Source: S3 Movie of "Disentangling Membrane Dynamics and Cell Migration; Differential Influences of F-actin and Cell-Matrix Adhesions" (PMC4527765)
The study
The authors film single H1299 human lung carcinoma cells migrating randomly on fibronectin, without serum, and use natural variation between cells and over time to ask how adhesion and F-actin features relate to migration and to membrane protrusion and retraction.

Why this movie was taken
It follows one untreated cell as a single-cell example to set beside the population data. Left: confocal images of cells stably expressing EGFP-paxillin (green, marks cell-matrix adhesion complexes) and RubyRed-LifeAct (red, marks F-actin); the white track is the path of the followed cell's centroid. Right: the same cell's path, as a coloured line (colour = time), on a plot of Cell Speed against Corrected Membrane Dynamics (CMD: protruding, retracting and short-lived area, after subtracting the part linearly explained by speed). Background dots are all cell observations; shades 1 to 5 appear to be CMD quintiles, low to high. One frame every 5 min; recordings lasted 8 h. Scale bar 10 µm.

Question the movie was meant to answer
How do the shape, adhesions, F-actin and movement of one cell behave over time, and how does this relate to its position on the speed-CMD plot?

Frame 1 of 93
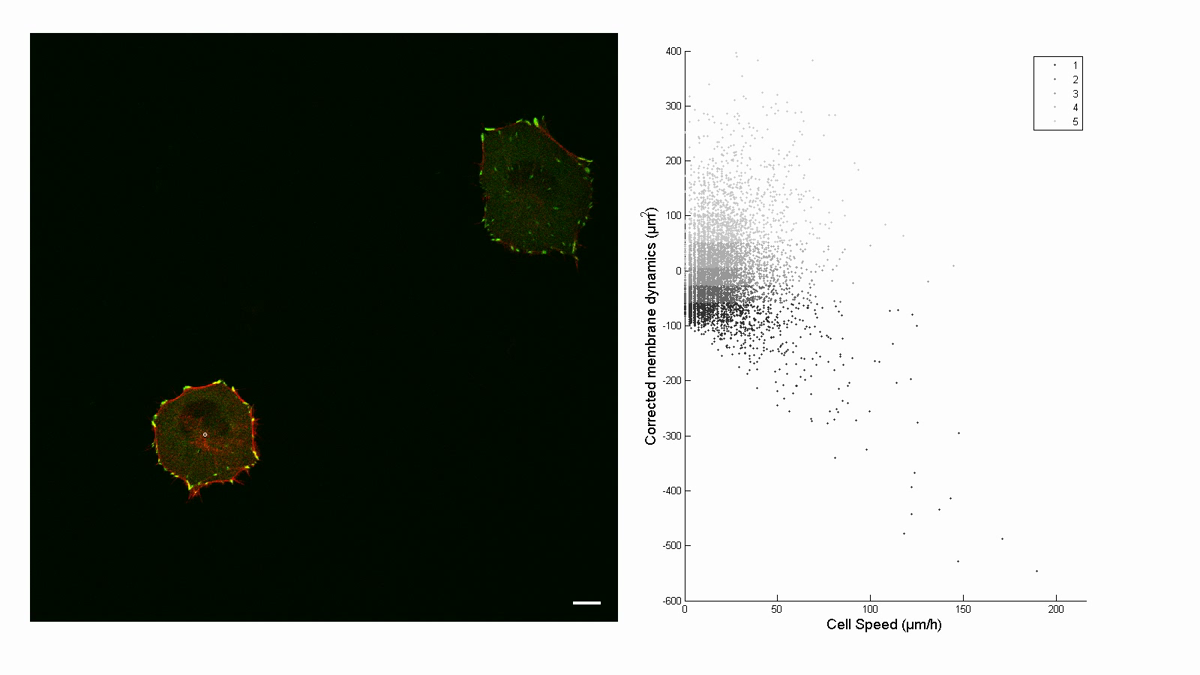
An H1299 cell crawls by coupling actin to fibronectin. Actin polymerisation pushes the membrane outward, integrin adhesions containing paxillin anchor it, and myosin-driven tension pulls on those anchors until some release and the edge retracts. Net movement needs these activities to be polarised; a cell that protrudes and retracts on all sides can remodel its edge heavily and go nowhere. The experiment separates the two by plotting speed against membrane dynamics corrected for speed. Without serum, the cell's own signalling and its contact with fibronectin probably drive most of this behaviour.

The followed cell, marked at its centroid, starts spread and without a clear front or rear. Paxillin gathers in short adhesions around nearly the whole margin, with few beneath the cell body, and LifeAct marks F-actin bundles along the edge between them. Several of these stretches are straight or bow inward, which suggests tension strung between anchors. Fine actin spikes project from part of the margin; one frame cannot say whether they are filopodia or retraction fibres. Looser F-actin lies beside the dark, off-centre nucleus. No broad lamellipodium is evident. The distant neighbour has more adhesions under its body, an example of natural variation. Speed and CMD need later frames, so the cell has no path on the plot yet.

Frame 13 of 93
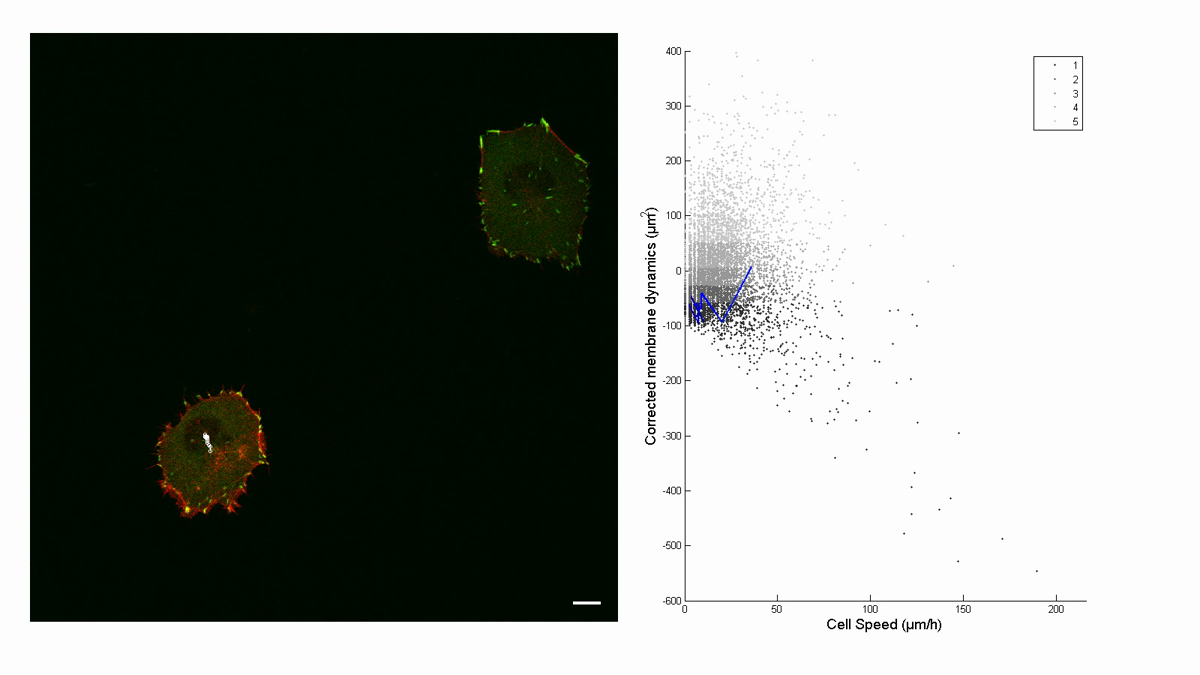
The followed cell breaks its symmetry after about 40 minutes of near standstill, and it does so front first. At first it stays nearly round, with paxillin adhesions holding most of the margin, and its plot path keeps to low speed and low CMD: anchorage and tension are roughly balanced. LifeAct-marked F-actin then gathers on the side away from the nucleus. That side pushes out by about 5 µm with spiky, adhesion-tipped protrusions, while the nuclear edge holds until the last 5-10 minutes and then draws in by only about 3 µm. Its large paxillin patches shrink before the edge yields, so weakening rear anchorage overlaps the frontal advance. The short spikes left there are more likely retraction fibres than filopodia.

The centroid shifts toward the protruding side, mostly in the last 20 minutes, in steps below about 20 µm/h. The plot ends with a jump to roughly 36 µm/h and CMD near zero, but plotted speed appears to cover the coming five minutes, so that burst is not yet visible as travel. Probably local Rac- or Cdc42-driven actin assembly started the polarisation and failing rear adhesion followed under myosin tension; the movie reports neither. The neighbour keeps its outline and large adhesions, apart from a margin that begins to ruffle, so the switch is probably specific to this cell.

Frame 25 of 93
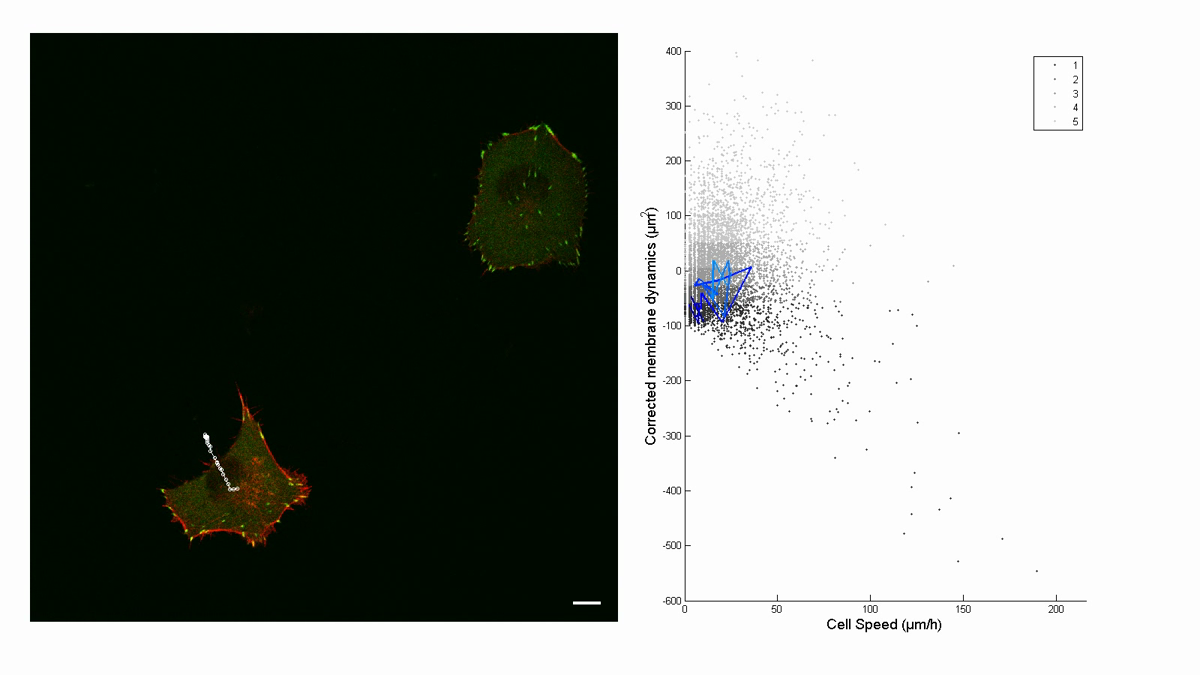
The cell releases its nuclear side, keeps the resulting polarity for most of this hour, then starts to redirect it. Within the first five minutes the nuclear edge collapses inward by about 7 µm, giving up about 200 µm² and leaving fine retraction fibres. This loss supplies most of the fastest step, roughly 36 µm/h, so rear release produces the burst. A small ruffle regrows there briefly; the edge then retracts more gradually while the opposite side creeps forward at about 14 µm/h, and the centroid covers about 16 µm along a nearly straight line. The rear empties into a concave edge, and the cell becomes angular: paxillin adhesions concentrate at corners, and LifeAct-rich cables bow inward between them. That fits contractile tension, probably from myosin, strung between fixed anchors.

The front also becomes concave by the end, while spiky protrusions build on one flank and the track turns sharply that way. Protrusion and traction are probably shifting to a new side. One rear corner held its place, withdrew, then sent out a thin F-actin spike beyond its former tip, so this is probably a new extension, not only a retraction fibre.

After the burst, speed stays mostly at 5-25 µm/h, yet CMD often sits above its starting values, reaching about 20 µm². The cell thus remodels more edge than at first without sustaining top speed. The neighbour spreads modestly on one side.

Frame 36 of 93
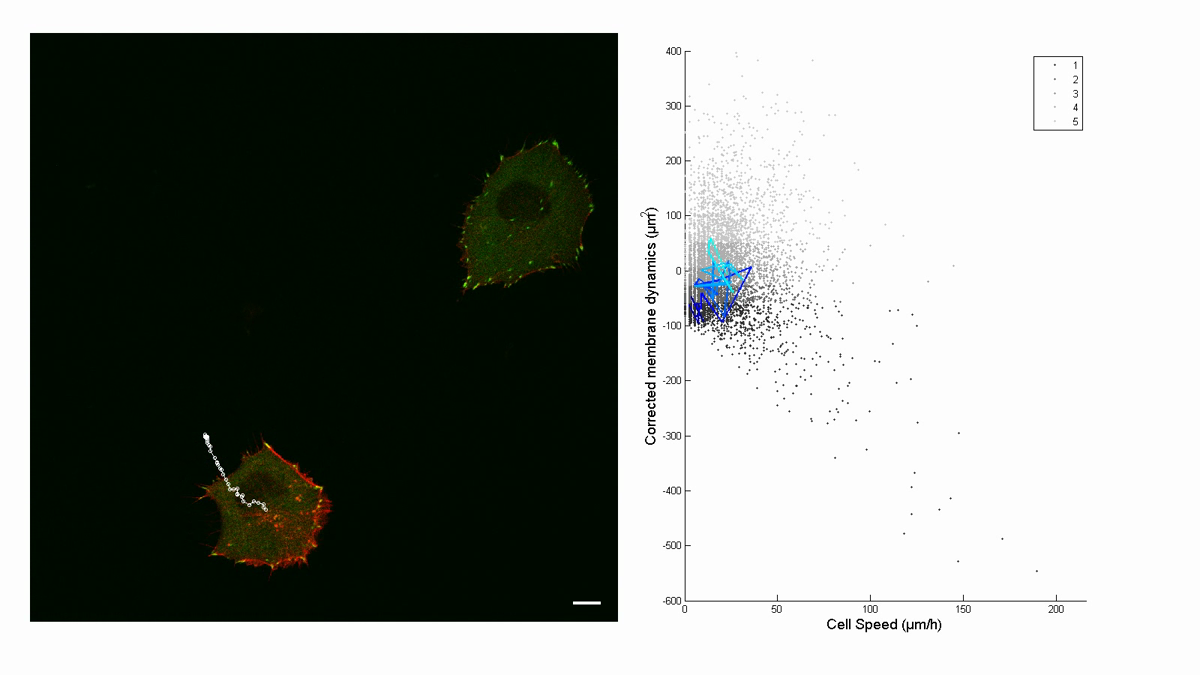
The cell completes its turn, but only after a contest between sides. Its turn looks hesitant at first: the flank opposite the new front also pushes out a spiky, F-actin-rich corner, and the track zigzags. That corner then withdraws, leaving fine, probable retraction fibres. By the end its side is concave, while the winning flank carries dense F-actin spikes and many small paxillin adhesions.

The former front's concave edge fills out. Partway through, a LifeAct cable lies inside the margin with membrane beyond it, suggesting that new protrusion overran the old contractile arc. The old rear corner repeatedly shortens and regrows its spike before withdrawing, which supports active extension there.

Net displacement is only about 13 µm in 55 minutes. Speed stays mostly around 10-30 µm/h, but CMD peaks late near 60 µm² at about 15 µm/h: reshaping several sides consumes edge activity that yields little travel. The neighbour draws into a teardrop, keeping its peripheral adhesions, so it too is now remodelling.

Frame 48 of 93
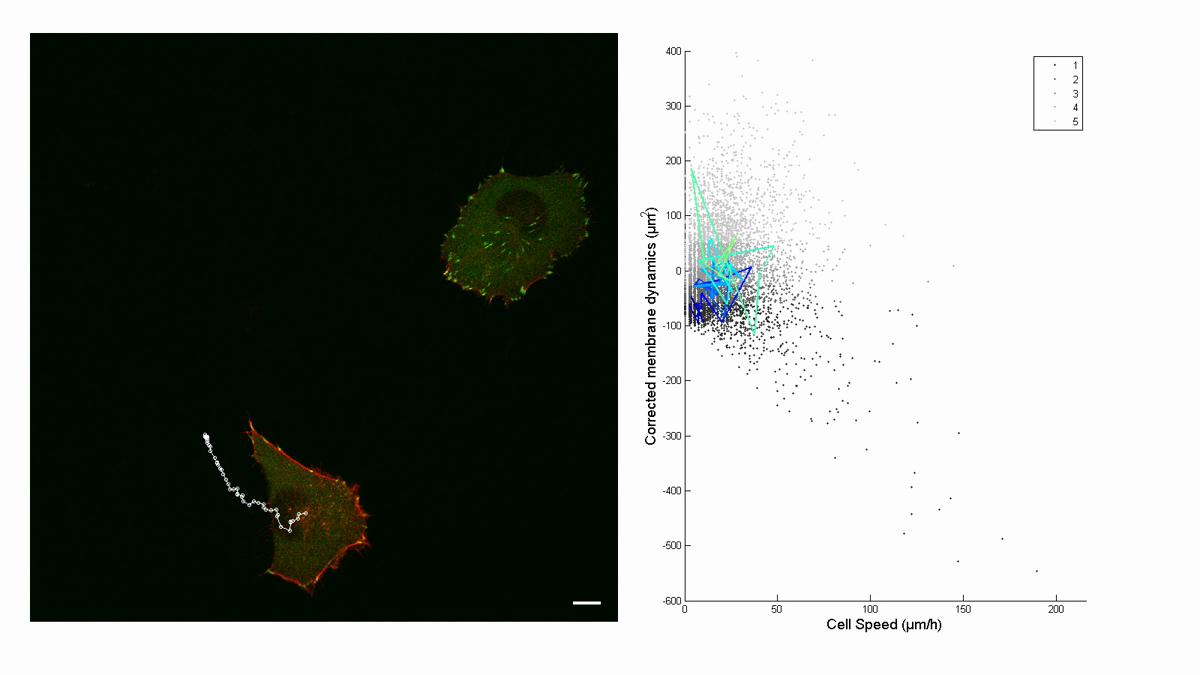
The cell renews its polarity through a cycle of collapse and re-spreading. The nuclear side keeps a small ruffle, then a thin spike, until about 20 minutes in. It then pulls inward, and a neighbouring corner shortens by roughly 10 µm; together they give up almost 500 µm² in ten minutes and carry nucleus and centroid forward at about 40-47 µm/h. Rear anchors probably yielded to myosin tension. During this release CMD stays at about 0-50 µm², so edge turnover is at or above what that speed predicts.

The collapsed corner then re-extends as an F-actin-rich tongue while the front advances: about 270 µm² is gained within five minutes, and the regrown corner pulls the centroid sharply back. CMD dips to about -115 µm² near 37 µm/h and then leaps to about 185 at only 3 µm/h. Because the plot appears to pair area gained in one step with speed in the next, this dip and peak probably describe the same burst of re-spreading. By the end, paxillin-tipped corners and long LifeAct cables frame a concave rear, and spikes concentrate at the front: a clearer polarity, though net travel is only about 14 µm. Paxillin adhesions now cover less than half of their starting share of the cell.

The neighbour rounds up and gains many elongated adhesions beneath its body without travelling far, so paxillin abundance alone does not predict movement.

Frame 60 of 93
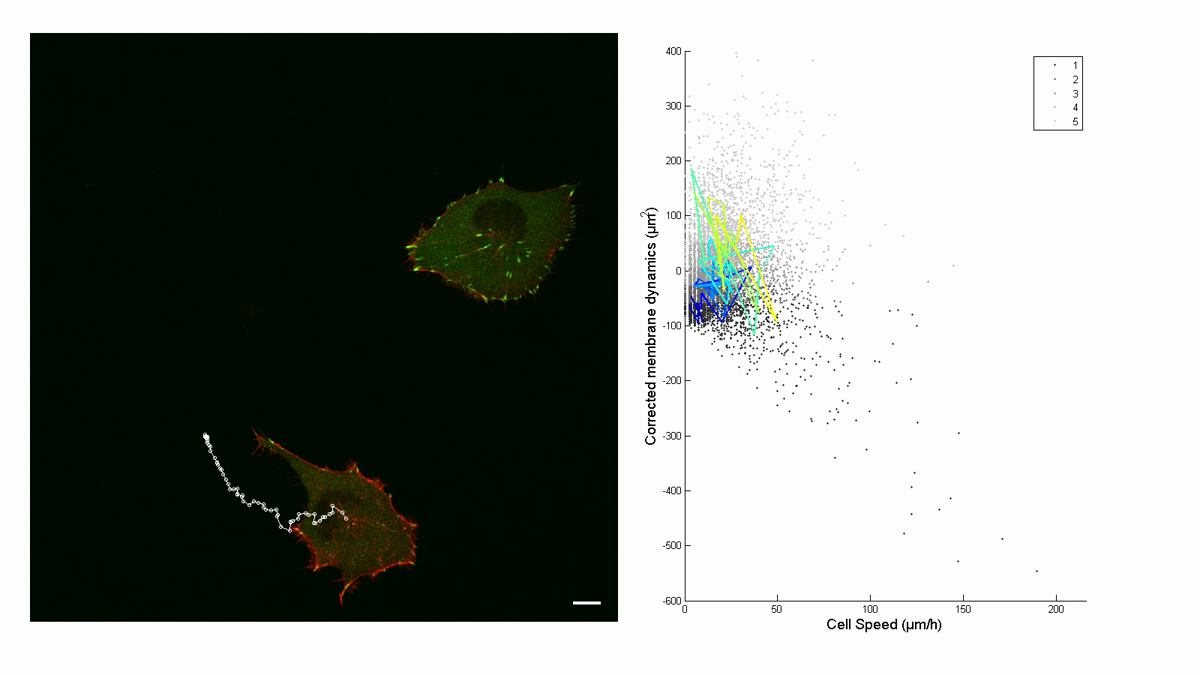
The cell keeps travelling forward, but a rear that will not let go limits it. Its trailing corner first collapses to a thin LifeAct-marked strand, probably because myosin tension empties the cytoplasm while the tip stays anchored; in the same five minutes the rear flank sends out two F-actin-rich fingers. Over the next 10-20 minutes membrane refills the strand into a broad, spiky tail, so the retained fibre probably served as a route for re-spreading. By the end the tail is thinning again, its tip only about 4 µm from where it began.

The front meanwhile sharpens, turns concave and broadens again, and the previously concave rear flank suddenly bulges out with F-actin spikes. The polarity noted last time is therefore not stable. Net travel is about 15 µm. The fast points with low CMD, near 39 and 50 µm/h at about -75 and -90 µm², match the two sudden outgrowths, each gaining about 270-280 µm² in five minutes; the high CMD that follows, about 100-140 µm² at 5-30 µm/h, probably includes that same new area. These swings therefore mark bursts of re-spreading, not quiet displacement. Paxillin adhesions remain sparse, at roughly a third of their starting share of the cell.

The neighbour extends an F-actin-rich corner that then gains large paxillin adhesions, consistent with adhesion maturation under load, and its body shifts that way.

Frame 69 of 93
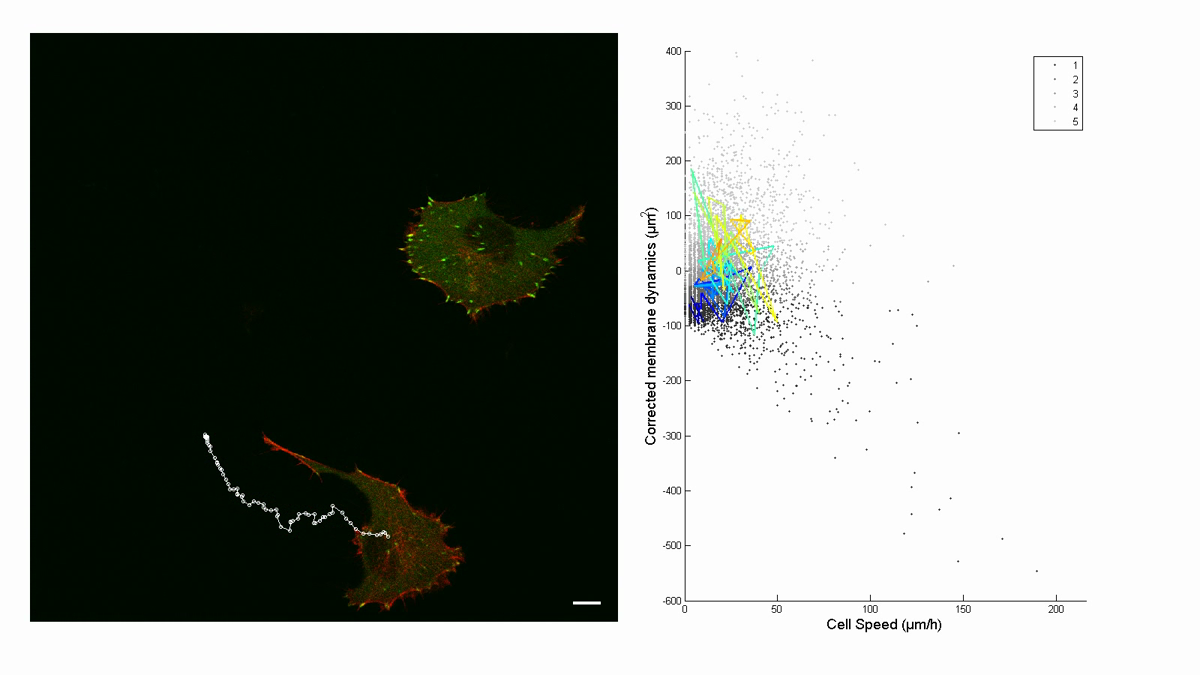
The cell drives its body forward while its tail stays attached, so it stretches rather than completing rear release. In the first 25 minutes the bulging flank beside the nucleus flattens and loses most of its spikes, and the nucleus advances with it. The tail empties to a LifeAct-rich strand with a paxillin adhesion along it, its tip slipping only about 5-6 µm. Myosin tension probably drives this emptying against persistent anchorage.

The front advances as a broad, spiky edge. The centroid covers about 16 µm, mostly early, then slows and hooks back slightly. By then the tail tip has fanned out again and the rear flank has regrown F-actin spikes, so outgrowth behind probably offsets advance.

CMD reaches about 90 µm² near 35 µm/h, while the front gains and the rear flank loses more than 100 µm² in each five minutes. It falls slightly below zero as speed drops, then recovers to about 60 as the rear regrows. Fast travel can thus accompany high CMD when front and rear remodel together.

The neighbour withdraws its paxillin-rich corner and rounds up. Its opposite corner then re-extends within about 5 minutes as an F-actin-rich lobe beside a concave edge, and it still keeps many adhesions.

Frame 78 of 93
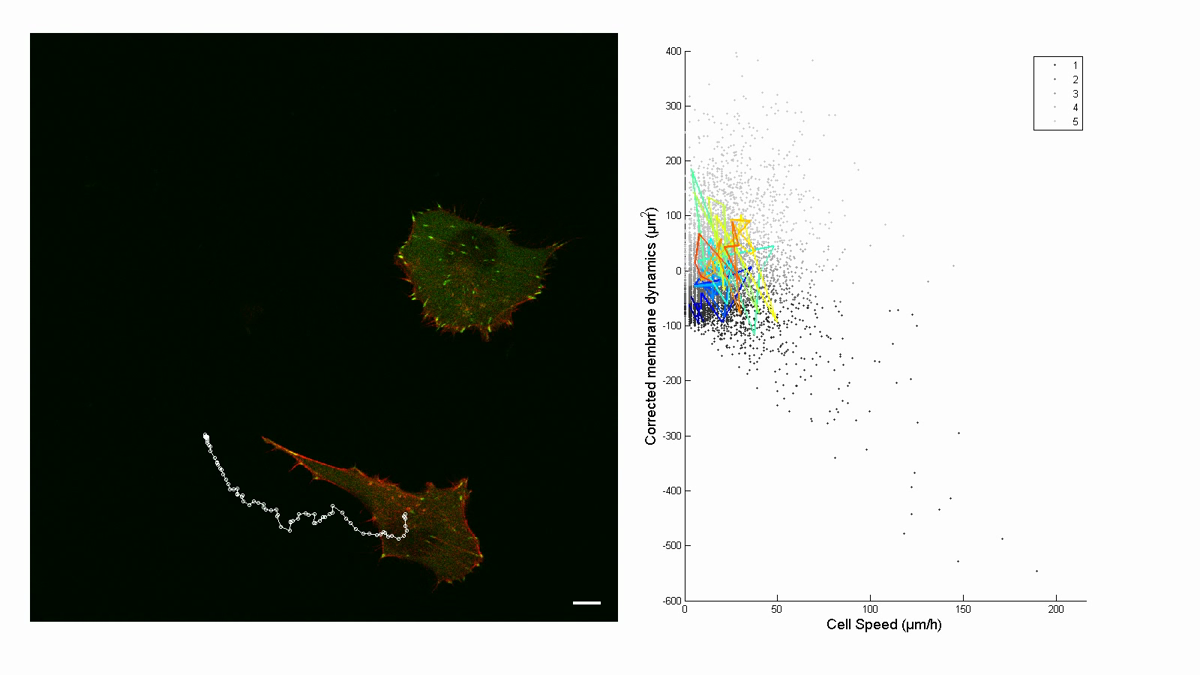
The cell redirects by withdrawing one flank while reviving its tail. In the first 15 minutes the tail empties to a LifeAct-marked thread while the body stays spread. Within the next 5 minutes membrane begins to refill it, and it then broadens around a long F-actin cable with paxillin adhesions along it. Its tip slips forward about 5 µm, then regrows almost to where it started. This supports the earlier idea that the anchored strand is a route for re-spreading.

Meanwhile the flank beside the nucleus withdraws by more than 300 µm² and a spiky corner grows on the opposite flank. F-actin bundles with paxillin at some ends cross the body, and the front becomes concave between two corners, consistent with tension between anchors. The centroid turns sharply, moving only about 9 µm net. Flank withdrawal accounts for roughly 60% of the sideways shift and tail refilling for about a third, so the turn is largely a redistribution of cell area. In H1299 cells of this kind, side protrusions often form at about 90° to the preceding tail retraction and cause turns [PMC4749554]; here the turn comes without tail release.

CMD spans about 90 to -75 µm² at 25-30 µm/h, then stays near 70 as speed drops below 10 µm/h, while the edge still gains and loses about 200 µm² in five minutes. The neighbour partly fills its concave edge and spreads a ruffling margin toward the followed cell, keeping many adhesions.

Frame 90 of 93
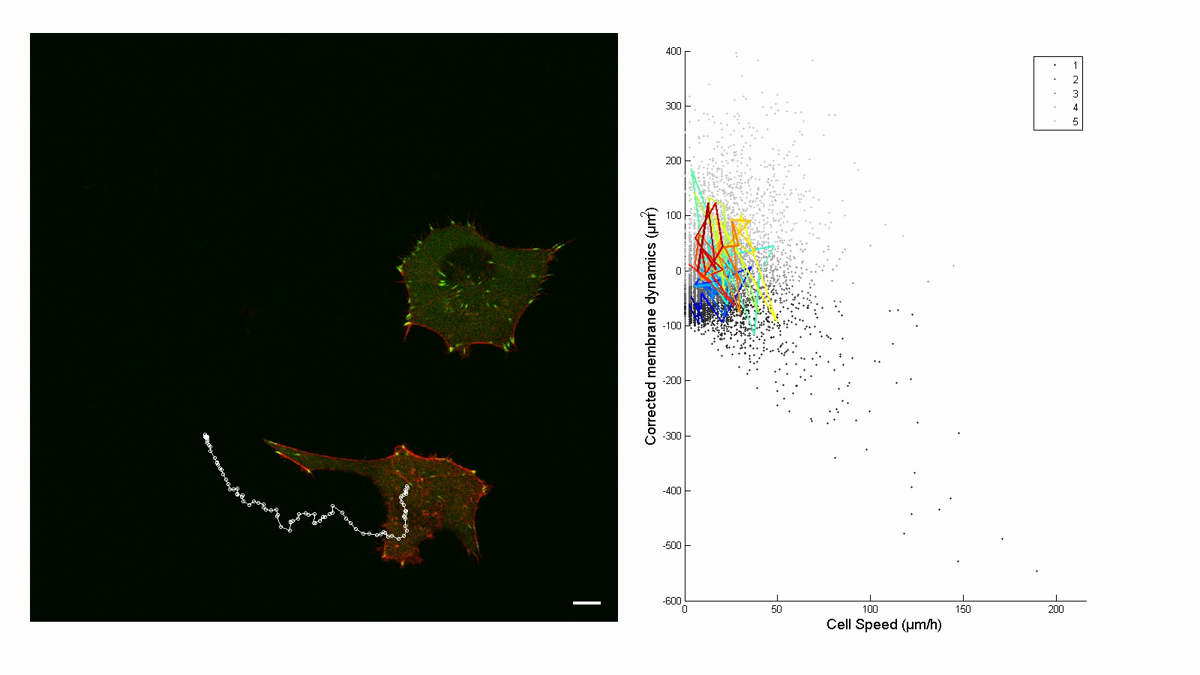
The cell carries its turn through by swapping sides, with its tail still attached. The flank facing the neighbour first bears spikes, then straightens along a LifeAct-rich cable running from tail to front corner. Within the next 10 minutes membrane pushes past this cable, as in the earlier turn, then builds a broad spiky edge. The opposite side withdraws, narrowing to a pointed corner beside a concave edge. The centroid moves about 10 µm, probably from outgrowth and retraction combined.

The tail tip barely shifts. Paxillin adhesions hold its tip and a side corner, so attachment now spans a wider end. In the last 10 minutes an F-actin-rich, ruffling lobe emerges on the retracting side: polarity is again contested. CMD mostly spans about 0-125 µm², peaking near 10-20 µm/h, so this reshaping again buys little travel.

The neighbour loses many marginal spikes; its edge bows inward between paxillin-rich corners, while more adhesions collect near its nucleus. That fits tension loading fewer, larger anchors.

